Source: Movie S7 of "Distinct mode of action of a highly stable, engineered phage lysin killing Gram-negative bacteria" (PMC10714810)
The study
The authors examine how the engineered lysin 1D10 acts on the Gram-negative bacterium Acinetobacter baumannii. 1D10 has four modules: the peptide cecropin A (CecA), a short linker, a cell wall-binding domain (CBD) and an enzymatically active domain (EAD) that degrades peptidoglycan. They compare 1D10 with CecA alone and with truncated versions, in dilute buffer (high turgor pressure inside the cells) or human serum (low turgor pressure).

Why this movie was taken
It shows A. baumannii RUH134 with the truncated construct CecA-linker1-CBD, which lacks the EAD, in the serum condition. Cells were washed in complement-inactivated human serum, mixed with the protein (2 µM) immediately before the experiment and placed on an agar pad made with 60% serum. Phase contrast, single panel, no fluorescent marker; bacteria appear dark on grey. The printed clock runs from 2 to 34 min over 66 frames, so about 30 s apart if evenly spaced. Scale bar 5 µm.

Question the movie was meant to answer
What, if anything, happens to the shape and phase-contrast appearance of the cells when exposed to the construct without its enzymatic domain at low turgor pressure, and when?

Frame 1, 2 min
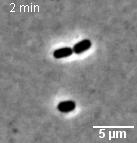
Three *Acinetobacter baumannii* cells still appear intact two minutes into the clock, each holding a dense cytoplasm inside a rod-shaped envelope. That envelope has an outer membrane rich in lipooligosaccharide, a thin peptidoglycan layer and an inner membrane. The peptidoglycan sets the rod shape and bears turgor, while the inner membrane keeps in the proteins and solutes. Two short rods, each a little over 2 µm long, meet pole to pole at a narrow junction and are probably sisters at or just past the end of division; the third cell is alone and stubbier.

The construct joins cecropin A, a cationic amphipathic peptide known to disrupt membranes, to a domain that binds peptidoglycan. Without the EAD it should not cut the wall, so any damage here should come from the membranes, or from wall binding. Serum lowers turgor, leaving less outward force to burst or bulge a weakened cell, and its salts and proteins can blunt cationic peptides.

Phase contrast reports cytoplasmic density: leakage would make a cell paler, while wall failure would let it round up or bulge. All three cells are uniformly dark, with smooth outlines and no blebs, so neither has visibly happened. This does not exclude protein already bound or small ion leaks, and nothing here shows whether the cells are growing.

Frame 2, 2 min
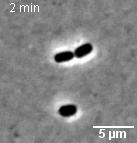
All three cells keep their density, rod shape and smooth outlines over this short step, still within minute 2 on the clock. Their inner membranes therefore still hold in the bulk of the cytoplasm, and their walls still set the shape. The two probable sisters keep the same narrow junction and the same angle to each other, with no bulge at the septal site, where new wall is being made or has just been finished and a weakened envelope might be expected to give way first. The cells and the specks in the pad shifted together, so this is stage or pad drift and not twitching.

So far, CecA-linker1-CBD has caused no rapid lysis or large-scale leakage. Binding to the outer membrane, or a loss of ions too small to alter cytoplasmic density, would go unseen here, and half a minute or so is too short to judge growth.

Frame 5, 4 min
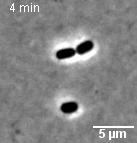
All three cells still hold their cytoplasm and rod shape at four minutes, so CecA-linker1-CBD has caused neither bulk leakage nor visible wall failure. Their bodies stay uniformly dark and their outlines smooth. The envelope may nevertheless already be responding, because the halo around the left-hand sister has been brightening since minute 2, by more than that around the lone cell in the same field. A uniform focus change would not single out one cell, so its contents are probably becoming optically denser, as early water loss would make them. The pair shortens by about 0.1 µm at most, which is too close to focus variation to count as shrinkage.

This fits a wall left uncut without the EAD, but it does not show that cecropin A is inactive. The peptide may still be crossing the outer membrane, may be held back by serum, or may have opened pores too small to release proteins. The cell interiors sit at the image's black limit, so a change in density would show in the halo before it showed inside the cell. No elongation is evident, but even fast-growing cells would lengthen only by a few percent over this interval, so growth arrest cannot be inferred.

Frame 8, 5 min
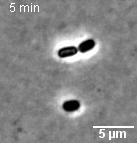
The left-hand sister of the pair is the first cell to respond: its interior has changed optically while its wall still holds the rod shape. A faint paler zone appears in its centre late in minute 4 and strengthens by minute 5, inside a dark rim. The cell has not visibly swollen, bulged or lost its smooth outline, and its septal pole stays closed. Its sister and the lone cell remain uniformly dark, so a focus shift is unlikely.

Inner-membrane damage by cecropin A probably underlies this, with cytoplasm starting to leak through an uncut wall. However, the halo around this cell has brightened rather than faded, which is odd for a cell losing mass. My earlier equation of paling with leakage was too simple: water loss or condensation could make a cell dense enough for its phase contrast to reverse. Whether the cell next fades or stays sharply contrasted should help separate these possibilities.

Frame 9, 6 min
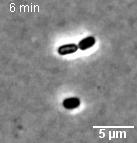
The affected sister keeps changing rather than lysing: the pale zone along its axis clears by about half again between minutes 5 and 6, at the same steady pace as before, while the dark rim, rod outline and cell length hold. The process is therefore progressive over minutes and not a single sudden rupture. A large inner-membrane rupture would probably have drained and faded the cell by now, and its strong halo argues against that. Limited leakage through small peptide pores remains possible, as does water loss that concentrates the cytoplasm; the movie cannot yet separate them.

The wall still sets the shape, as expected without the EAD, although low turgor would also hide some weakening. The other sister and the lone cell remain uniformly dark. This one-sided response suggests the sisters' cytoplasms are already separated by a closed septum. Why one cell responds first is unclear; cells may differ in peptide uptake or envelope state.

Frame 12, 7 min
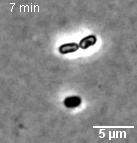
The second sister has now responded as the first did, about two minutes later, so the construct's effect is not a quirk of one cell. Its interior changes within roughly a minute: faint mottling late in minute 6, then a pale zone along its upper side and septal end by minute 7, leaving a dark patch against the opposite flank. The cytoplasm is therefore changing unevenly, perhaps because membrane damage starts locally or because part of it condenses or pulls away from the envelope.

The halo around this cell broadens as its interior pales, as happened with its sister. This favours water loss and a denser cytoplasm reversing phase contrast over simple leakage, though phase contrast alone cannot settle it. Both walls still hold rods without swelling or bulging. The first sister's pale zone goes on widening and clearing at much the same pace, about three minutes after it first appeared. The lone cell remains uniformly dark.

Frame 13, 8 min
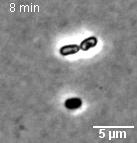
The contents of both sisters are becoming more uneven, but neither cell is bursting. In the first responder, the pale zone is now divided near the septal end by a darker band, with a small granular patch beyond it; hints of this were already there at minute 7. In its sister, the dark patch persists at mid-cell while the paler areas on either side, toward the two poles, stand out slightly more. Clumping of cytoplasm or nucleoid, or local retraction from the envelope, could produce this, but phase contrast cannot identify the material.

The halos stay strong and the rod outlines hold, so wholesale emptying remains unlikely and the uncut wall still sets the shape. The lone cell remains uniformly dark. In *E. coli*, cecropin A permeabilizes dividing cells sooner, often from the septum. The order among cells here would fit that, although three cells are too few and the first pale zone began centrally.

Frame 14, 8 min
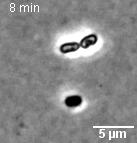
Both responding sisters have largely held their state over this half minute or so, which suggests their cytoplasm is being rearranged gradually rather than expelled. In the first responder, the darker band near the septal end still divides the pale zone and now looks more continuous with the lower flank. In its sister, the dark mid-cell patch persists between paler ends, perhaps slightly less solid. Both differences are close to frame-to-frame variation. A patch that stays in place fits clumped or retracted material held against the envelope better than freely diffusing contents, but its identity remains unknown.

I called both outlines intact rods, but the second sister's flank beside the dark patch is slightly stepped in both frames. This could be a local inward pull on the envelope, though the strong halo makes the edge unreliable. Neither sister swells or loses its halo, so wholesale emptying is still not evident. The lone cell remains uniformly dark at minute 8, under the same exposure.

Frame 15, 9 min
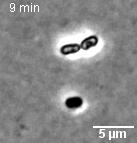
Both responding sisters have settled into a slowly changing state, with their altered contents held inside walls that keep the rod shape. In the first responder, the dark band still separates the long pale zone from the small pale area at the septal end, and is at most slightly more solid. In its sister, the dark mid-cell patch stays against the same flank between two pale ends. Because these patterns keep their places as the whole field drifts, they are probably real structures, such as condensed cytoplasm or nucleoid, rather than freely mixing contents.

The step in the second sister's flank also persists, which modestly strengthens the case for a local inward pull or dent. Neither cell swells, bulges or loses its strong halo. The lone cell is still uniformly dark about four minutes after the first response, so susceptibility differs among cells on the same pad, for reasons the movie does not show.

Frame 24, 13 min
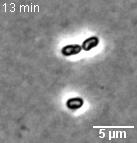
The lone cell has now responded too, so it was delayed rather than resistant, about five minutes behind the first responder. Its interior begins to pale within about half a minute of minute 9; the core clears further by minute 11, leaving dense material against one flank, then holds. Its halo had begun to creep up shortly before. The visible start may therefore mark where a gradual rise in density crosses the optical limit, after a slower passage of the peptide through the outer membrane.

The lone cell's halo strengthens as its core pales, while its length falls by about 5%, near 0.1 µm, at almost unchanged width. That weakens simple emptying and fits modest water loss. In *E. coli*, the human peptide LL-37 also shortens cells as their membranes become permeable (PMC5509375).

The sisters' contents are still reorganizing. The first responder's band thickens into a dark crossbar, and its interior is already darkening again from about minute 10. Within one half-minute step in minute 11, its sister's mid-cell patch gives way to a continuous pale arc with dense material along the opposite flank, and the junction between the sisters opens slightly, so that cell may have rolled or retracted. The uncut walls still hold all three shapes.

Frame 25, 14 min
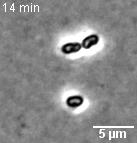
All three cells keep their altered state over this half minute, with rearranged contents held inside walls that still set the shape, but they are not at a standstill. In the first responder, the dark crossbar still splits a larger pale area from the small one at the septal end, and the pale areas continue a slow decline that began around minute 10. Its sister keeps the pale arc curving around dense material on the opposite flank. The lone cell's pale core, with dense material intruding from one flank, changes within frame-to-frame variation.

The strong halos and stable outlines weaken the idea of wholesale leakage: five to nine minutes after responding, no cell has faded to a ghost. Early water loss and condensation, now slowly giving way in the first responder to water re-entry or limited leakage, would fit better. That cell is waisted beside its crossbar and its sister's flank remains indented, so the envelope may be drawn in where dense material gathers, although the halos blur these edges. Without the EAD, the wall probably remains uncut, but low turgor would also limit bulging.

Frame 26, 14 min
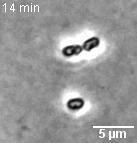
The sisters' contents now look more sharply divided, but much of this step is optical: the whole frame, empty pad included, is brighter, which thins the dark rims of all three cells, and changes in the pad texture with a faint extra fringe beside the pair's halo suggest a focus shift as well.

In the first responder, the septal end now reads as a small, thin-rimmed round compartment, separated by the dark crossbar and a clearer waist from the denser outer part. Its sister keeps a compact dark mass against the indented flank, with paler contents elsewhere. Both patterns were already present, so the step probably reveals existing structure more than it creates any. The deeper waist could mean the envelope is being drawn in around condensed material, or that a septum had started there; phase contrast cannot tell.

The lone cell keeps its pale core and smooth outline, with the dense flank still intruding. No cell bulges, bursts or loses its halo. The thinner rims cannot be read as loss of material unless they persist once brightness and focus return.

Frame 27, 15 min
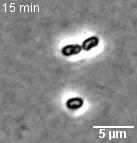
All three cells remain in their altered state, and their rims are thick and dark again at minute 15. The extra fringe beside the pair has also faded, so last step's thinning came from brightness and focus and gives no support for loss of material.

The structure that stays through this change is more trustworthy. The first responder still has a small rounded compartment at its septal end, set off by the dark crossbar, and its waist remains deeper than at the start of minute 14, so part of that deepening was probably real. Its pale areas also keep dimming. Its sister still has dense material along the indented flank, now reading as a continuous band toward the septal end, with the pale strip opposite; refocusing could account for that difference. The lone cell's pale core and intruding dense flank are unchanged.

About ten minutes after the first response, no cell has burst, bulged or faded. The contents have probably condensed or retracted unevenly inside walls that still hold, though loss of ions and small solutes would not show.

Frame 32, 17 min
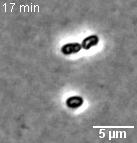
All three cells remain in their altered state and none lyses, but two interiors are clearly darkening. In the first responder, the larger pale area narrows and the small septal compartment dims, so its pale signal falls by nearly a third; the lone cell's core becomes greyer and shorter, losing about as much. Brightness and pad texture are steady over these two minutes, so this is a change in the cells.

Two readings fit. Condensed cytoplasm may be spreading inward from the flanks, or, if the pale cores come from contrast reversal in very dense cytoplasm, a slight loss of density would darken them again. The halos weaken slightly at the same time, which favours the second. That loss could be slow leakage through peptide-damaged membranes or water coming back in, so I should not treat leakage as finished.

The second sister, by contrast, keeps a clear pale strip, and its flank beside the dense mass now looks more concave, giving a bean-like outline. This again suggests an inward pull on the envelope, though the halo blurs that edge. No cell bulges or rounds up, consistent with an uncut wall under low turgor.

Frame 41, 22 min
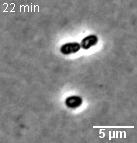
All three cells are now losing their pale cores. The first responder's two pale areas dim to small grey spots. The lone cell's core shrinks to a short remnant, and the second sister, which had lagged, loses over a third of its pale signal and keeps a streak mainly in its septal half.

If the cores came from contrast reversal in over-dense cytoplasm, darkening means that density is falling, probably by slow leakage through cecropin-damaged membranes or by water re-entering. The halos weaken alongside, which simple spreading of condensed material within the cell would not explain. The lone cell and the second sister also broaden by a few percent without lengthening, a small change that favours water re-entry. Darkening does not show that the membranes have recovered, and cell lengths have barely changed, so there is no sign of renewed growth.

The second sister's indented flank looks shallower, as re-expansion would make it, though the halo blurs the edge. No cell bulges locally, bursts or fades to a ghost, consistent with uncut walls holding shape at low turgor.

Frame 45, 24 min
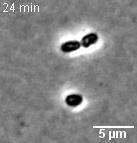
The three cells remain in their altered state, with rearranged contents held inside walls that still keep the shape. The first responder reorganizes abruptly: its dark crossbar and two grey spots persist into minute 23, then within about half a minute give way to a single short pale streak near mid-cell. Its outline becomes smoother and slightly slimmer, and the waist disappears in the same step. The other two cells keep their patterns and the pad keeps its texture, so this belongs to the one cell and is not a focus change. The cell has probably rolled on its long axis and shown another side; a sudden shift of condensed material is the alternative.

If it rolled, the crossbar and waist lay on one side of the cell, which speaks against a complete septum, because a septum would look the same from every side.

The lone cell's core goes on dimming gradually. The second sister keeps a fading pale streak, and its flank is still indented, though less than at minute 17, so partial re-expansion remains possible. No cell bulges or lyses.

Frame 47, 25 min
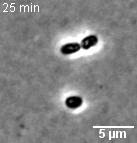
All three cells hold their altered state over this minute, with no lysis, bulging or fading to a ghost, so any remaining leakage is slow and the uncut walls still set the shape. The first responder keeps its short mid-cell pale streak and its smooth outline without a waist, so the new pattern lasts. A faint grey patch is also visible toward its septal end, separated from the streak by darker material. The crossbar may therefore be seen from another side rather than lost, and the argument against a septum is suggestive at best.

The second sister's pale streak dims slightly, with its flank still indented, and the lone cell keeps only a small pale spot that is also a little fainter. The slow loss of the pale cores therefore continues in these two cells while the first responder holds steady. Nothing suggests renewed condensation, recovery or growth.

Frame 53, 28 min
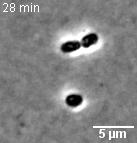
The second sister goes on losing its pale core, as it has since before minute 22 and as the other two cells have done. Its streak dims gradually from minute 25 to 28, leaving a weak grey patch in its septal half. Falling density in over-condensed cytoplasm would fit, through slow leakage or water re-entry, and the slightly weaker halos agree with it better than with dense material merely spreading back into paler regions.

This cell's indented flank looks a little smoother and its body slightly broader, perhaps as its contents re-expand, though the flank feature varies from frame to frame. The lone cell also broadens slightly while its spot fades. Slow re-entry of water would link the broadening with the falling density. The first responder keeps its short streak and the separate grey spot toward its septal end, so the dark material between them probably persists in some form.

All three cells keep their length and show no local bulge. The darker interiors resemble the starting state, but show neither recovery nor growth.

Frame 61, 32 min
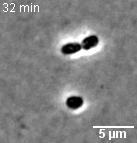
All three cells keep drifting slowly toward uniformly dark interiors inside intact outlines, with no late lysis. The lone cell's pale spot has almost gone by minute 32, and the second sister's grey patch fades further to faint mottling in its septal half. The first responder's short streak dims around minute 30 and returns by 31, so that is a brief flicker rather than an event; its grey spot near the septal end is now barely distinct.

Slow loss of density from over-condensed cytoplasm still fits. The halos keep weakening but remain strong, so the cells retain much of their mass. The lone cell and the second sister are still becoming slightly broader without lengthening, which suggests that water is re-entering, perhaps through membranes damaged by cecropin A; leakage alone would not broaden them.

The second sister's flank still looks stepped near its septal end, so re-expansion is incomplete there. The cells have not lengthened, which in half an hour suggests growth is arrested or very slow, though serum and the pad could contribute without an untreated control.

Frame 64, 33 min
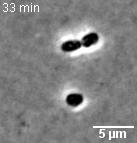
All three cells hold their late state through minute 33, with dense contents inside rod-shaped envelopes and no lysis, bulging or measurable elongation. The first responder keeps its small pale mid-cell spot, and the grey patch near its septal end is distinguishable again, so its near-loss at minute 32 was probably focus flicker rather than further darkening. The second sister keeps faint mottling and a stepped flank, while the lone cell is almost uniformly dark. Any remaining leakage or redistribution is now too slow to see over a minute.

The lone cell responded last yet has lost its pale core most completely, so the later darkening does not simply follow the order of onset; cells may differ in how much their contents condensed or how leaky their membranes became. Its return to a dark appearance is not evidence of survival, because interiors near the image's black limit hide modest density differences, and viability was not tested here.

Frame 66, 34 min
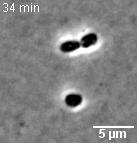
All three cells end the movie with dense contents still held in closed envelopes, and nothing new happens by minute 34. The first responder's mid-cell spot is at most slightly fainter and its septal-end grey patch is again barely visible, within the flicker seen before. The second sister keeps faint mottling toward its septal end, and the lone cell stays uniformly dark.

Over the whole record, each cell's interior paled unevenly, starting between about minutes 4 and 9, then slowly darkened without bursting, bulging locally or fading to a ghost. The lone cell ends shorter and broader than it began, about 1.9 by 1.45 µm against 2.1 by 1.3 µm, so it has become stubbier inside an unbroken outline. CecA-linker1-CBD therefore probably disturbs the inner membrane and cytoplasm through cecropin A while leaving a wall strong enough to keep the cell closed at low turgor. The strong halos argue against wholesale emptying, but limited leakage, condensation and water movement remain unseparated. In the companion serum movies, CecA alone and full-length 1D10 produce the same pale-then-dark course without bulges, so cecropin A is the likely common cause, and the intact outline here cannot be credited to the missing EAD.

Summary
*Acinetobacter baumannii* keeps its dense cytoplasm behind an outer membrane and an inner membrane, with peptidoglycan between them setting the rod shape. CecA-linker1-CBD joins a membrane-disrupting peptide to a wall binder and lacks the domain that cuts peptidoglycan.

All three cells stayed uniformly dark for the first minutes, although the first sister's halo was already brightening. Their interiors then paled one at a time: the first sister from late minute 4, the second between minutes 6 and 7, and the lone cell from minute 9. Paling developed over one and a half to three minutes while halos strengthened, and the lone cell shortened slightly. The first sister began to darken again at about minute 10 and the others by about minute 14; darkening continued through minute 34 as halos weakened and the lone cell and second sister broadened slightly. No cell burst, bulged locally or faded to a ghost.

Cecropin A probably disturbed the membranes, causing water loss and condensation, then slow loss of density by leakage, water re-entry or both, while the wall held. Neither that sequence nor the molecular cause is shown directly.

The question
The cells keep closed, unbulged outlines, but their phase appearance changes markedly. They are uniformly dark at minute 2. Both sisters have pale, patchy interiors by minute 7, and all three are altered by minute 11. By minute 24 the pale areas have shrunk, and by minute 34 only faint spots remain. Shape changes are small: transient indentations in the sisters, and a lone cell that goes from about 2.1 by 1.3 to 1.9 by 1.45 µm.

Preserved shape fits an uncut wall at low turgor but does not prove it. In the companion movies, CecA alone and full-length 1D10 in serum give a similar pale-then-dark course without bulges, so the response needs neither the EAD nor the CBD. Local bulges appear with 1D10 in dilute buffer but not with this construct there, so bulging seems to need both wall cutting and high turgor. Phase contrast cannot separate leakage, condensation and water loss, and the return to dark does not show recovery.

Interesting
1. The paling largely reverses, and the halos strengthen and weaken with it. The cytoplasm may become over-dense and then regain water or lose mass; the late broadening favours water. In *E. coli*, LL-37 also shortens cells as each membrane becomes permeable (PMC5509375). I am moderately confident of the pattern, less so of the cause. Quantitative phase imaging with cytoplasmic GFP and a membrane-impermeant DNA dye would separate these.

2. Onsets span roughly five minutes, with the paired sisters first. Each looks abrupt, but interiors start at the image's black limit and halos rise beforehand, so the apparent threshold may be partly optical. Septating *E. coli* cells tend to be permeabilized earlier by LL-37 (PMC5509375); a division link here is weak with three cells. Outer- and inner-membrane permeability reporters and a division marker in many cells would test both ideas.

3. Dense material gathers in bands or against one flank, sometimes beside a waist or indentation. It could be condensed nucleoid, clumped cytoplasm or local retraction of the inner membrane. The first sister's crossbar and waist vanished in a single step at minute 23 while the rest of the field stayed unchanged, so that cell probably rolled and the structure was one-sided. Confidence is moderate for the patches and lower for the indentations. Nucleoid and inner-membrane labels, or cryo-electron tomography, could identify them.

